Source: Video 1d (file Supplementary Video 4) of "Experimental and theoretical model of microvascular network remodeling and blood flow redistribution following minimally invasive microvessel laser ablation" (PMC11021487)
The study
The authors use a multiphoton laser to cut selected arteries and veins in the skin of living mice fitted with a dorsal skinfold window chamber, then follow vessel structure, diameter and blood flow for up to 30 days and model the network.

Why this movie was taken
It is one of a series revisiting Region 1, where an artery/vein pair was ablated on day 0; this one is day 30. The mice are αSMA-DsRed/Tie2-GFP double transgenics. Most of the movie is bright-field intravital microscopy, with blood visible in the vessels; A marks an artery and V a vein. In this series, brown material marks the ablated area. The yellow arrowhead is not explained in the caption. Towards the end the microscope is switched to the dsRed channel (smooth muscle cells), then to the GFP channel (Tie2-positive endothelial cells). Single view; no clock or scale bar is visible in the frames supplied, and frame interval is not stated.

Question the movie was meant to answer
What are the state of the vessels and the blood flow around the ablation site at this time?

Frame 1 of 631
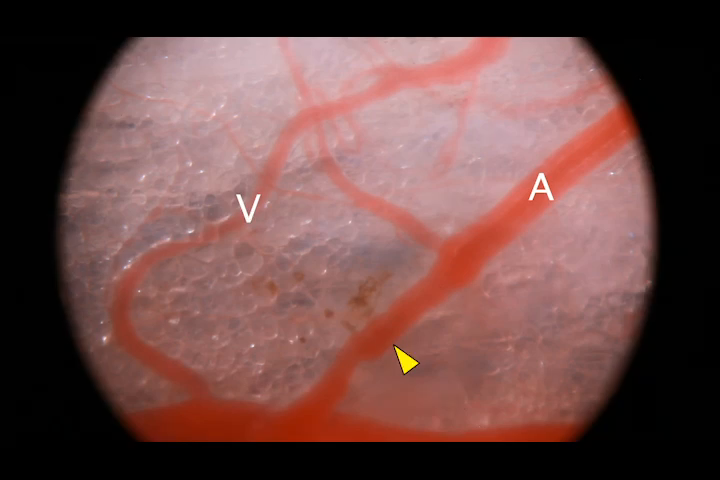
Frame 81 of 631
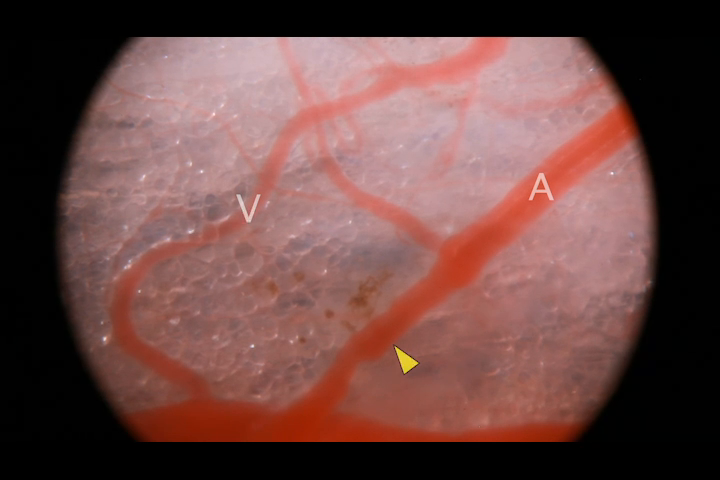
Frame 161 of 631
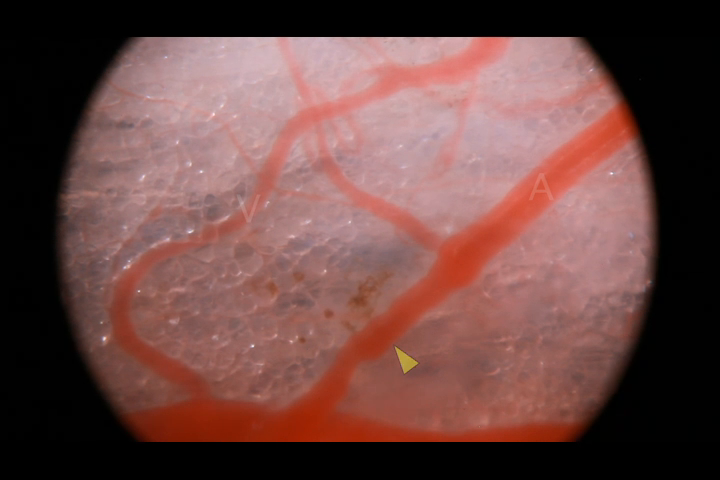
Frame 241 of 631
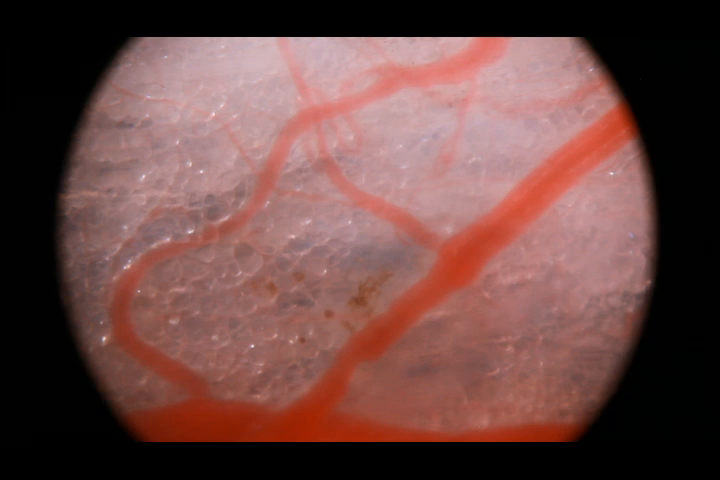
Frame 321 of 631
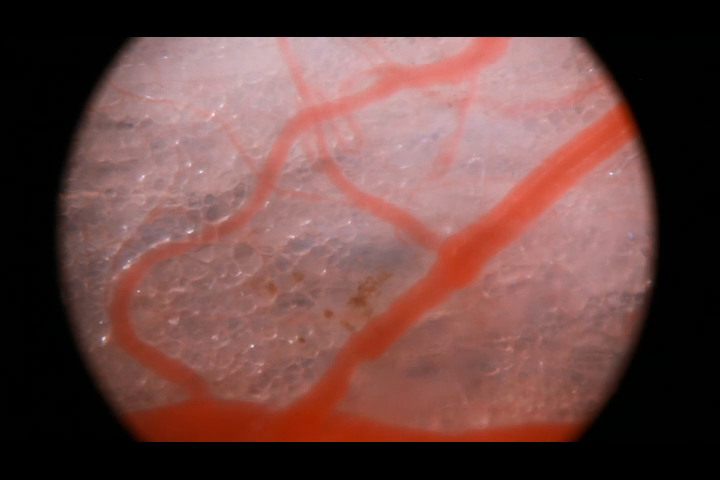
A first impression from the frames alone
The rejoined artery keeps a one-sided step in calibre where its smooth muscle coat is patchy. Frames show: in bright field A is swollen beside the residue, then narrows abruptly on the wall away from the residue. This does not change in frames 1-441. In αSMA-DsRed (443-605) the same wall breaks into separate bright spots, with a bright clump at the step, and the arrangement returns after the focus sweep at 505-523. Established: arterial calibre adapts to shear over days to weeks, so a persistent step implies uneven local adaptation. Inference: the step may be the join between surviving and rebuilt wall, where new smooth muscle has not yet formed a continuous coat. A weak, outward-bulging wall or tethering by scar are alternatives.

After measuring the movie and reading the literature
Regrown artery narrows beside a bright muscle-marker lump
In one mouse skin artery that rejoined after laser cutting, a short one-sided narrowing on day 30 lies beside a bright lump of smooth-muscle reporter, not at the gap in that reporter, and what made it is untested.

This concerns one artery in one mouse on one clean day, and the cause of what is seen is untested.

Region 1's artery was cut by laser. On day 6 its upper stump ended beside a side branch and its lower stump first appeared at the edge of a large vein. A thin thread bridged the interval on day 20. By day 30 it was a substantial artery. The first reader saw a swelling beside the brown residue, then an abrupt one-sided step, and linked it to patchy smooth muscle.

The narrowing is real. The blood column falls from about 29 to 23 px, with a ratio of 0.78-0.81 in 23 of 23 time bins. The lumen shadow in the GFP channel shows the same notch. It is a neck rather than a step, because the vessel re-widens to 26.5 px.

The link to missing muscle fails at the neck. The one clear gap on that wall lies about 100 px upstream, near the upper join. At the neck the reporter is continuous and has its highest sampled peak on that wall. During the focus sweep this lump loses sharpness with the vessel walls and vein edge, unlike background patches. Beading also occurs on the side branch.

What the lump is remains open. At a fixed threshold its outer edge moves in 3-4 px while the lumen edge moves about 9, so signal occupies part of the notch. But the distance between the two DsRed peaks shrinks as much as the lumen does, signal spills across the lumen, and the band is equally broad or broader beside an unrelated patch upstream. A thickened or scarred arterial wall near the lower join (about 40%) and a remnant of the ablated vein stump pulling or pressing on the artery (about 38%) fit nearly equally. The lump tapers to the vein's cusp, which favours the latter. Local tone, immature coat and optics are less likely.

Clean repeats are 0 of 3 earlier movies. Day 23 has a similar narrowing (22.5 to 16.5 px), but the vein edge overlaps it; day 20 could not be scored; day 6 was still interrupted.

The paper reports reconnection and outward widening. Neither the text read nor Figs 1, 2, 3, 5, 6 and Supplementary Fig. 1 describe this neck. Smooth-muscle-rich narrowing after arterial injury is well known, so this is at most a single new instance of a familiar kind. A z-stack with elastin and endothelial stains would show whether the lump lies inside the arterial wall.

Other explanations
1. Remnant of the ablated vein stump, or scar, pressing on or tethering the artery: about 38%, close to the first. For: an artery/vein pair was cut here; the large vein has a pointed cusp here on day 6; diffuse day-23 DsRed sits on the vein side of the crossing; on day 30 the lump tapers to the cusp; the outer contour is indented and signal spills over the lumen. Against: it blurs with the artery wall, though the vein edge also does.
2. First reader's reading, muscle not yet continuous at the step: about 7%. Against: signal continuous and strongest at the neck. For a weaker version: the real gap on day 30 lies near the upper join, and the same wall is also weak near the junction on day 23 (contrast near zero at s 100 and 140).
3. Local active contraction: about 8%. Ratio constant in 23 of 23 bins; no vasodilator or clock.
4. Optical effect (tilt, overlap, focus): about 7%. Against: three channels agree on the notch. Tilt could explain the upstream gap.

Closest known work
Nearest opened: PMC11021487 (source): same artery, reconnection, smooth muscle migration, outward remodelling. What is left: the focal neck and its place relative to the muscle signal in one vessel.
PMC4193961 (opened in passages): after mouse carotid ligation, medial smooth muscle cells make most of the neointima. Same: smooth-muscle-rich growth after arterial injury. Differs: ligated large artery, sections and lineage tracing; here the layer is unknown and it may not be neointima.
PMC8196691 (abstract in a check, not opened): neointima at arteriovenous fistula anastomoses causes stenosis. Same: narrowing at a join; differs: surgical, venous side.
PMC10775362 (abstract in a check, not opened): preprint of the source.
Six searches of titles and abstracts found no paper on a focal neck in a self-rejoined laser-cut skin artery; this is a limited search.

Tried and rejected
First straightening was off-centre and discarded; axis recentred. Edge tracing jumped at s 20-50 and 240-260 in some time bins (sd 2.4-11.5 px). Day-20 tracing failed at s 180-200 and 220, and day-23 tracing dipped falsely at s 200. Field width is 601-607 px in three movies, which suggests but does not prove equal magnification, so days are compared only as ratios. DsRed brightness was not compared between days (high day-23 background). The earlier statement that the band is thickest at the neck was too broad and is withdrawn: it is broader still at s 90-110 beside a patch. 'Neck and bulge grew together' is reduced to a lead. Focus artefact was tested with the sweep; wide-field depth resolution is coarse. Repeat test with a fixed threshold and peak position was run; the printout of its pre-sweep half was cut off, so only the post-sweep half covers the neck.

